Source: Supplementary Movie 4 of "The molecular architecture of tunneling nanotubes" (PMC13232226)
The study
The authors use live imaging and cryo-electron tomography to examine tunneling nanotubes (TNTs), thin membrane bridges suspended between two cells, in cultured cells under different conditions.

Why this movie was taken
It belongs to the chemotherapy-resistance model. THP-1 cells (human acute monocytic leukemia line, which normally grows in suspension and is differentiated with PMA so that it adheres) were treated with daunorubicin, a leukemia drug that is itself fluorescent. Live confocal imaging; one field in three panels: left, LysoTracker (acidic compartments, mainly lysosomes; grey); middle, daunorubicin (grey); right, merge, LysoTracker green and daunorubicin magenta, so overlap looks white. The related figure also lists tubulin and nuclear stains, not shown here. The printed clock runs from 00:00 to 01:48; it is labelled "sec" but reads as min:s, which would be about 2 s per frame over 55 frames. The scale bar appears to read 10 µm. The frames do not mark which structures are TNTs.

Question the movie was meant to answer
Where is the daunorubicin signal relative to LysoTracker, and how do the two signals behave over time in the cells and in any thin connections between them?

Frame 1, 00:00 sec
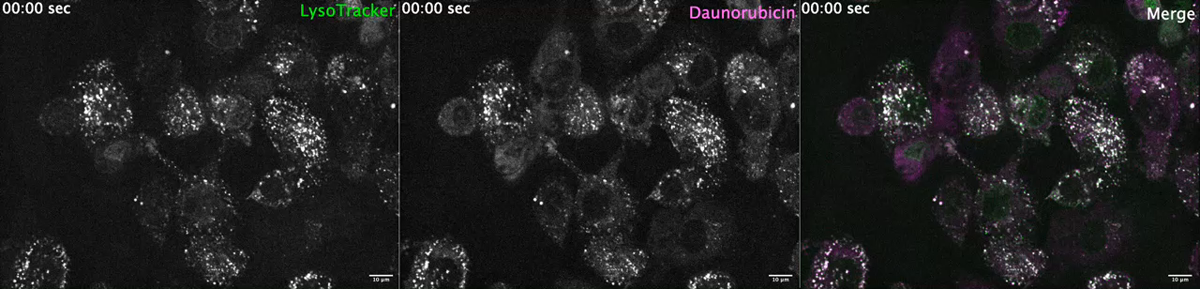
These PMA-differentiated THP-1 cells are macrophage-like and rich in lysosomes, and most are holding daunorubicin in acidic compartments. Daunorubicin is a weak base: its neutral form crosses membranes, then becomes protonated and trapped in an acidic lumen. Its lethal target is nuclear DNA, where it intercalates and blocks topoisomerase II, so lysosomal trapping can protect a cell. LysoTracker accumulates by the same chemistry, and in most cells the drug puncta coincide with it, appearing white in the merge; spectral bleed-through could add to that match.

The cells differ in how they hold the drug. Heavily loaded cells pack puncta around a dark nucleus, although DNA binding quenches daunorubicin, so a dark nucleus need not be drug-free. A few neighbours, including the rounded cell at the cluster's edge, show diffuse daunorubicin with few LysoTracker puncta; they probably have fewer or less acidic lysosomes, or are damaged.

A thin, beaded process runs from a bright patch beside one diffusely stained cell toward the cells below, with signal in both channels. It is a candidate TNT, but could be a retraction fibre or an ordinary protrusion. The movie can test whether its drug-loaded vesicles move, and which way; one frame cannot show transfer.

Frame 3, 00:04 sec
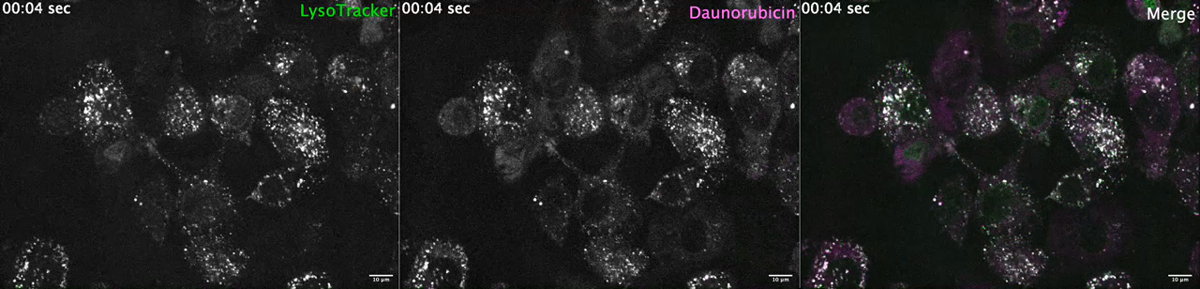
Over these four seconds the cells hold their drug stores almost unchanged. In the most heavily loaded cell, the large LysoTracker-positive compartments stay clustered beside the nucleus, while smaller puncta toward its edge shift slightly. Lysosomes elsewhere alternate pauses with motor-driven runs along microtubules, often near 1 µm/s, so a sustained run could cover several micrometres here. None stands out, so most of these compartments are probably tethered, crowded or pausing.

The candidate TNT persists as a continuous, beaded process. Its beads remain spread along it, but they are too similar and closely spaced to follow individually, so neither direction nor transfer can be read.

The diffusely stained cell beside it keeps a nucleus-like region that is stronger in LysoTracker than in daunorubicin, surrounded by the reverse. The channels are therefore not copies of each other, which weakens wholesale bleed-through as an explanation for the shared puncta. Why LysoTracker signal lies there is unclear; nonspecific staining is possible.

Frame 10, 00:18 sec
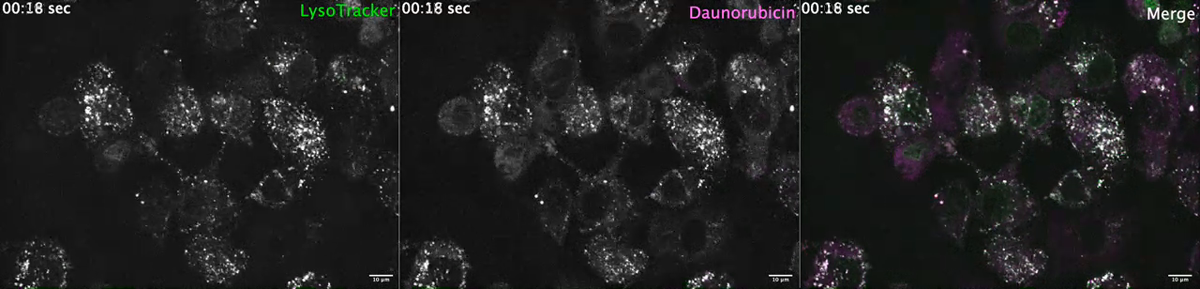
The candidate TNT carries drug-loaded cargo. From 00:12 to 00:18 one bright compartment, with signal in both channels, leaves a pair near the tube's middle and runs about 7 µm toward the cells below, at roughly 1 µm/s. That speed and directness fit motor transport along microtubules, which are not labelled here, better than diffusion. Brightness links it across the 2 s gaps, so a swap of neighbouring beads is possible. The bead where the tube leaves the bright patch stays put, so the whole tube is not sliding. The run stops about 3 µm short of the lower cell's rim, so it is transport without delivery, and the tube's identity is still unproven.

Inside the most heavily loaded cell the large clusters beside the nucleus and the row of puncta along its edge hold their positions over the same 14 s, so restraint there is probably local: crowding, opposing motors or contacts with other organelles. Smaller puncta rearrange at the margin farthest from the candidate TNT, leaving a darker gap. Drug and LysoTracker puncta still largely coincide, with no sign of bulk release from lysosomes.

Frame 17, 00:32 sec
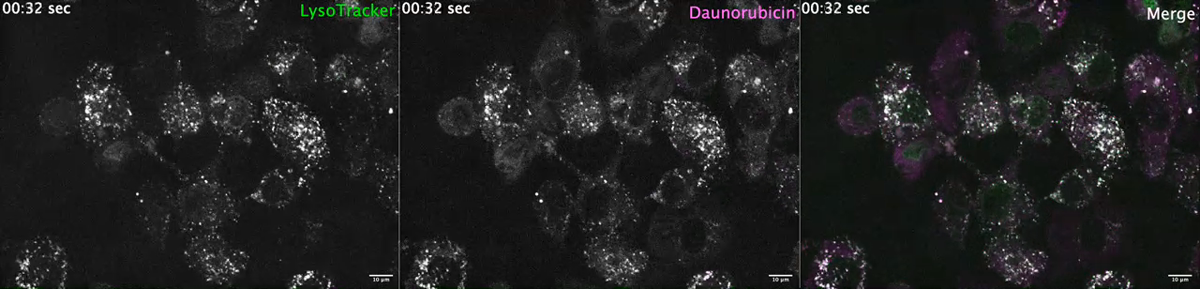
The cargo in the candidate TNT reverses. A bright compartment near the lower cell at 00:20 turns back and covers about 4.5 µm toward the bright patch by 00:26, at roughly 0.8 µm/s, with signal in both channels. At 00:28 a bright compartment stands another 4 µm nearer the patch; it is probably the same one, though it may have joined a dimmer bead already there. In other cells lysosomes carry both kinesin and dynein and can switch direction on microtubules [PMC9452499], which would explain a reversal before delivery. Nothing enters either cell.

The heavily loaded cell keeps its large perinuclear clusters anchored through 32 s. At the margin across the nucleus from them, an already bright compartment lengthens into a rod of about 2 µm as a neighbouring punctum joins it by 00:24, and the rod persists to 00:32. That could be fusion or two compartments lying end to end; the resolution cannot separate them. The edge row described earlier as stable becomes thinner, so it is less firmly held than the perinuclear store. Nuclei and diffusely stained neighbours show no sustained gain in daunorubicin.

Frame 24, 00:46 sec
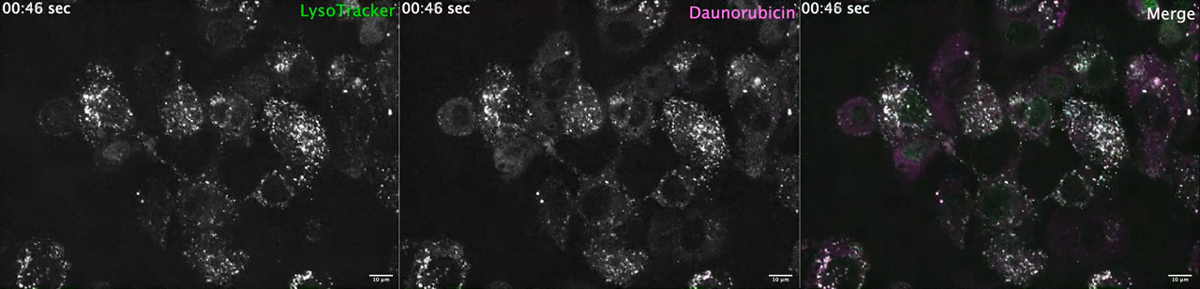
The candidate TNT shows a slower return of cargo, so its compartments do not all travel at one speed. Between 00:40 and 00:46 one with signal in both channels moves about 2.3 µm from near the lower cell toward the bright patch, near 0.4 µm/s, while the bead at the tube's root stays still. A second, lighter bead closes on its neighbour in the middle until they appear as one. Slow motion could mean opposing motors or drag in a narrow tube. Nothing reaches either cell.

In the most heavily loaded cell the dense store beside the nucleus stays put through 46 s. The rod-like compartment at the opposite margin divides into two touching spots by 00:46, which favours adjacent compartments over a completed fusion, though fission is possible.

Its elongated neighbour across the field combines both modes of drug distribution: diffuse daunorubicin fills its cytoplasm, while a large rounded body and smaller puncta hold concentrated signal. That body barely moves or dims, so it is probably a stable endolysosome or lysosome cluster. By 00:44 a faint boundary divides the dark, nucleus-like region beneath it; an indented nucleus or a vacuole drifting into focus could explain this. Nuclei show no sustained daunorubicin gain, although quenching limits that test.

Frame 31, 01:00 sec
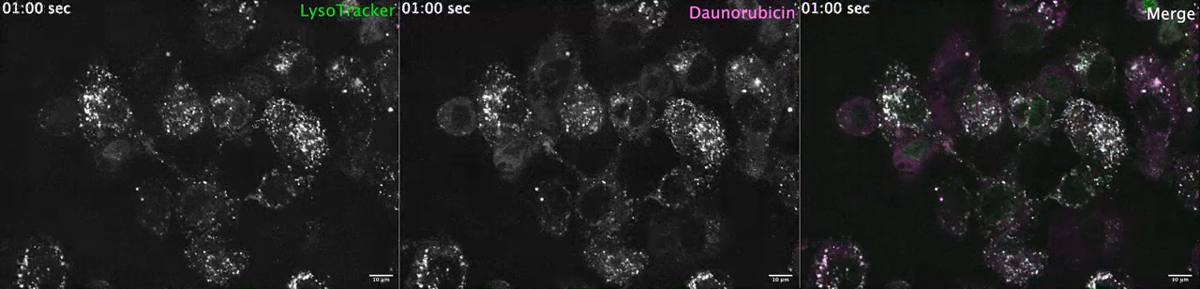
The cells continue to hold drug in lysosomes and rearrange only small compartments, with no net redistribution after a minute of recording. In the heavily loaded cell beside the diffusely stained one, the perinuclear clusters and even a lone punctum over the dark nucleus stay in place. Such isolated compartments are not crowded by neighbours, so crowding alone cannot explain the restraint; tethering or balanced opposing motors probably contribute. In the large oval cell, puncta now outline a darker patch more clearly, through local rearrangement or a small focus change.

In the elongated neighbour, the large drug-rich body remains fixed, and faint structure persists inside the nucleus-like region. That persistence favours a folded nucleus or internal nuclear structure over a briefly passing vacuole.

The candidate TNT is in a pause: the beads at its root and middle hold within about 1 µm. Elsewhere, a single punctum carrying both signals leaves the margin of the lower cell and creeps about 2 µm across the gap toward the tapered tip of a drug-loaded neighbour. A second thin connection, too faint to resolve, probably guides it, but it has not reached that tip.

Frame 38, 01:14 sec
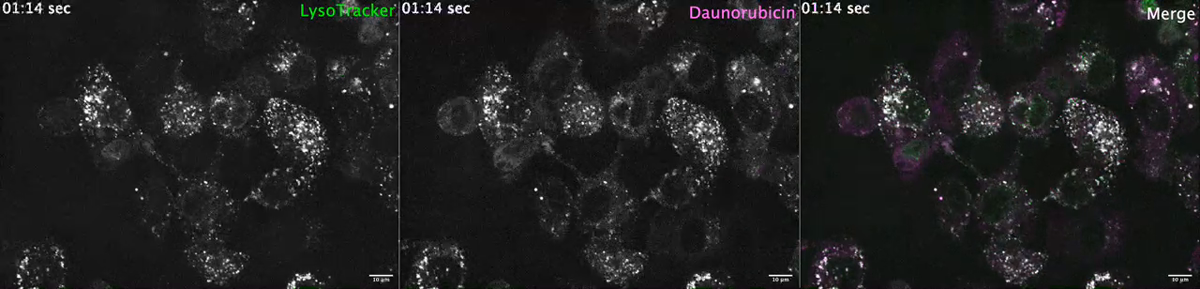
The heavily loaded cell reshapes its peripheral lysosomes while its perinuclear drug store stays anchored. At the margin across the nucleus from that store, three or four separate daunorubicin puncta draw into a close pair by about 01:08 and then into a small open loop by 01:12, still present at 01:14. Several lysosomes have probably gathered around an unlabelled body, such as a macropinosome or a larger endosome, which could allow contact or fusion. Chance alignment or a slight focus change could also produce a loop, and no fusion is resolved. The lone punctum over the nucleus still has not moved, which supports tethering or balanced motors.

The candidate TNT stays attached. The bright compartment at its root edges about 1 µm outward by 01:06 and then slips back until it cannot be told from the bright patch, a failed start rather than a departure. The beads left in the middle are dimmer and hold their places, so the tube looks more like a faint strand. Nothing enters either cell. Neither channel shows a burst of drug into cytoplasm or nuclei.

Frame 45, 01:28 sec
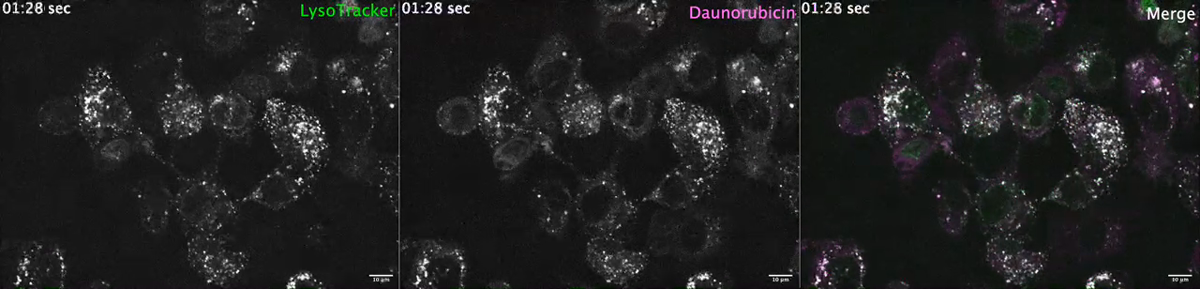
The rounded, heavily loaded cell in the middle of the group fills a narrow protrusion with acidic, drug-bearing compartments. It points away from the candidate TNT, is about 10 µm long, and over these 14 s gains distinct puncta along its shaft as well as at its tip, in both channels. Lysosomes are probably moving into an existing protrusion, although a shift of focus could also bring them into view. No second cell is seen at its end.

The large oval cell keeps the darker patch on its lower flank, probably its nucleus, with little change; the dense store beside it and the thin row of puncta along its outer edge also hold. The nucleus-like region of the diffusely stained cell becomes slightly more sharply outlined, which favours a small drift of focus toward mid-nucleus.

The cell below the oval one keeps a tapered extension aimed at its neighbour, with drug compartments at both base and tip; whether it reaches the other cell is unclear. In the candidate TNT a bright compartment waits at the root, and a mid-tube bead slips less than 2 µm toward it before stopping. Daunorubicin still largely coincides with LysoTracker puncta, with no visible release.

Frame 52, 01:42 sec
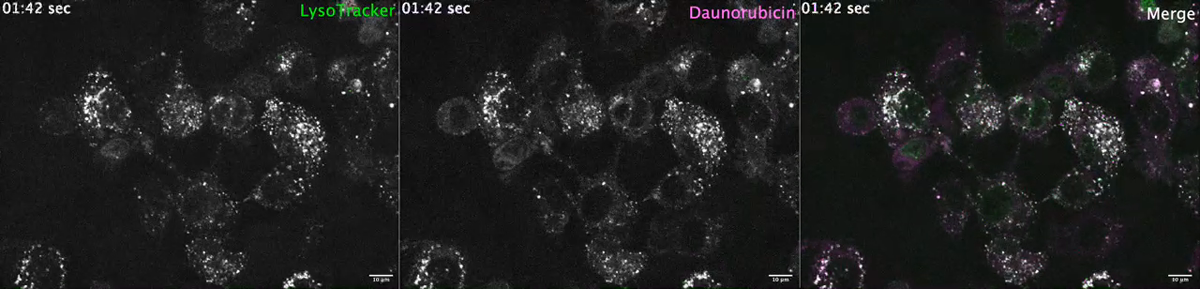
The candidate TNT launches cargo toward the lower cells. From 01:28 to 01:34 the bright compartment waiting at the tube's root leaves the patch and travels about 5.5 µm, near 0.9 µm/s, until it meets a bead in the middle. By 01:40 one compartment has moved on another 3 µm, leaving a dimmer one behind, then slows about 6 µm short of the lower cell. Both channels show each step, so an acidic compartment is probably taking its drug with it. This again suggests motor transport, without delivery, even though the strand as a whole is fainter.

The rounded cell's protrusion lengthens by about 3 µm, its farthest punctum appearing beyond the old tip between 01:32 and 01:38.

In the elongated neighbour one punctum with both signals appears beside the nucleus-like region at 01:38 and is there at 01:42; it may have risen into focus. The arc of small compartments and the large body hold their places.

The rounded cell pressed against a heavily loaded neighbour keeps its diffuse daunorubicin and dark nucleus and gains no sizeable drug puncta, so contact alone produces no detectable transfer of drug-filled lysosomes here, though 14 s is short and free drug could pass unseen.

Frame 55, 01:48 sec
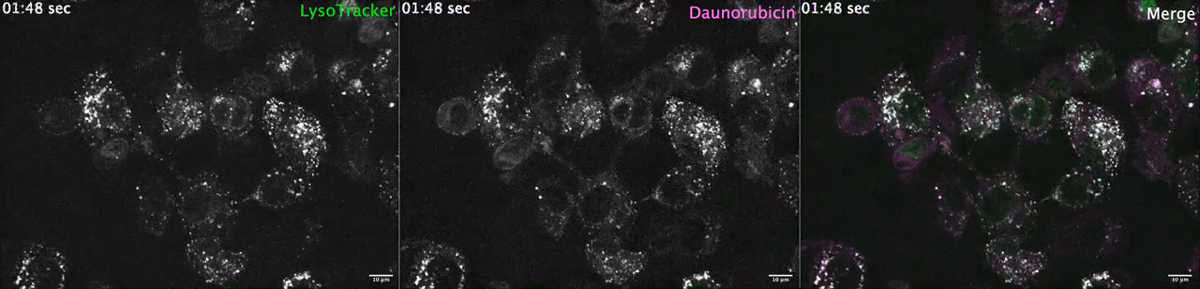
The cells end the recording with daunorubicin still held mainly in LysoTracker-positive compartments. The large oval cell keeps its dense store and nucleus-like gap in place. The punctum beside the elongated neighbour's nucleus-like region is gone by 01:44, so it was a passing visit through the focal plane rather than a lasting arrival.

The cell above the oval one gathers its drug compartments tightly against one side of a dark, round nucleus. In other cells dynein draws lysosomes toward the centrosome in this way [PMC9452499], so the same probably holds here. The oval cell's other neighbour has two dark territories divided by a steady daunorubicin-bearing boundary, either a lobed or double nucleus or two overlapping cells.

In the candidate TNT the leading compartment has nearly stopped, about 6 µm short of the lower cell, while the one behind it slips about 1 µm back toward the patch. A second faint strand, clearest in LysoTracker at 01:48, now runs from the rounded loaded cell toward the tube's middle, a possible branch or a separate fibre. Across 1 min 48 s the cells show stable lysosomal sequestration and a thin connection along which drug-bearing compartments move both ways, without a delivery seen. Rare, slow or out-of-focus transfer remains possible.

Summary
PMA-differentiated THP-1 cells hold daunorubicin mainly in acidic compartments, where this weak base becomes protonated and trapped [PMC4359223]. Such sequestration can keep drug from nuclear DNA. About two-thirds of the bright drug-punctum area overlaps LysoTracker from start to end, while a few neighbours hold diffuse drug with few acidic puncta. Perinuclear stores stay anchored; small compartments at cell margins regroup, including a loop at 01:12–01:14.

A beaded candidate TNT, about 16 µm long, carries compartments with both signals in both directions. One runs about 7 µm toward the lower cells at 00:12–00:18 and one returns at 00:20–00:28, near 1 µm/s. A slower return follows at 00:40–00:46, and another leaves the bright patch at 01:28 and has moved about 10 µm by 01:48. Runs alternate with long pauses, and none is seen to enter a cell. The strand's signal roughly halves over the movie. Diffuse daunorubicin weakens in several cells while bright puncta persist.

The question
The movie answers most of it. Daunorubicin largely coincides with LysoTracker from 00:00 through 01:48, with a separate diffuse pool in some cells. Different patterns argue against wholesale bleed-through, although partial bleed-through remains possible. Inside cells both signals rearrange together over short distances, with no burst of release. In the candidate TNT they move together along the tube, which fits drug-loaded lysosomes carried by motors, probably on microtubules; neither is labelled here. Identity across 2 s gaps rests on brightness and continuity, so single runs are moderately certain. Doxorubicin granules were seen to pass between cells through TNTs in cancer lines [PMC6013499]; here delivery, and the TNT's identity, remain unshown.

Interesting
1. Cargo turns back or stalls about 3–6 µm short of the lower cell. Opposing motors, a narrow or closed far end, or chance over a short recording could explain this. Confidence in the motion is moderate, in the cause low. Faster imaging with a membrane marker and tubulin, plus motor inhibition, would test it.

2. Diffuse daunorubicin falls by about a third in the cytoplasm of the cell beside the candidate TNT, and by about 10–30% in other diffusely stained cells, while puncta persist. Free drug could be leaving or entering lysosomes, but bleaching and focus drift are at least as likely. Vary the light dose, image whole volumes and block efflux pumps or lysosomal acidification.

3. Nucleus-like regions in several cells show more LysoTracker-channel than daunorubicin signal, from 00:00 onward. DNA quenching of daunorubicin, nonspecific dye binding or bleed-through from a nuclear stain could explain it. Single-dye controls and daunorubicin lifetime imaging would separate these.

4. The rounded, loaded cell in the middle of the group fills a protrusion pointing away from the candidate TNT. It is faint at 00:00, bears puncta from 00:18, and lengthens by about 3 µm around 01:32–01:38. It could be a growing TNT precursor carrying lysosomes, or an existing process entering focus. Membrane-labelled volume imaging would decide.

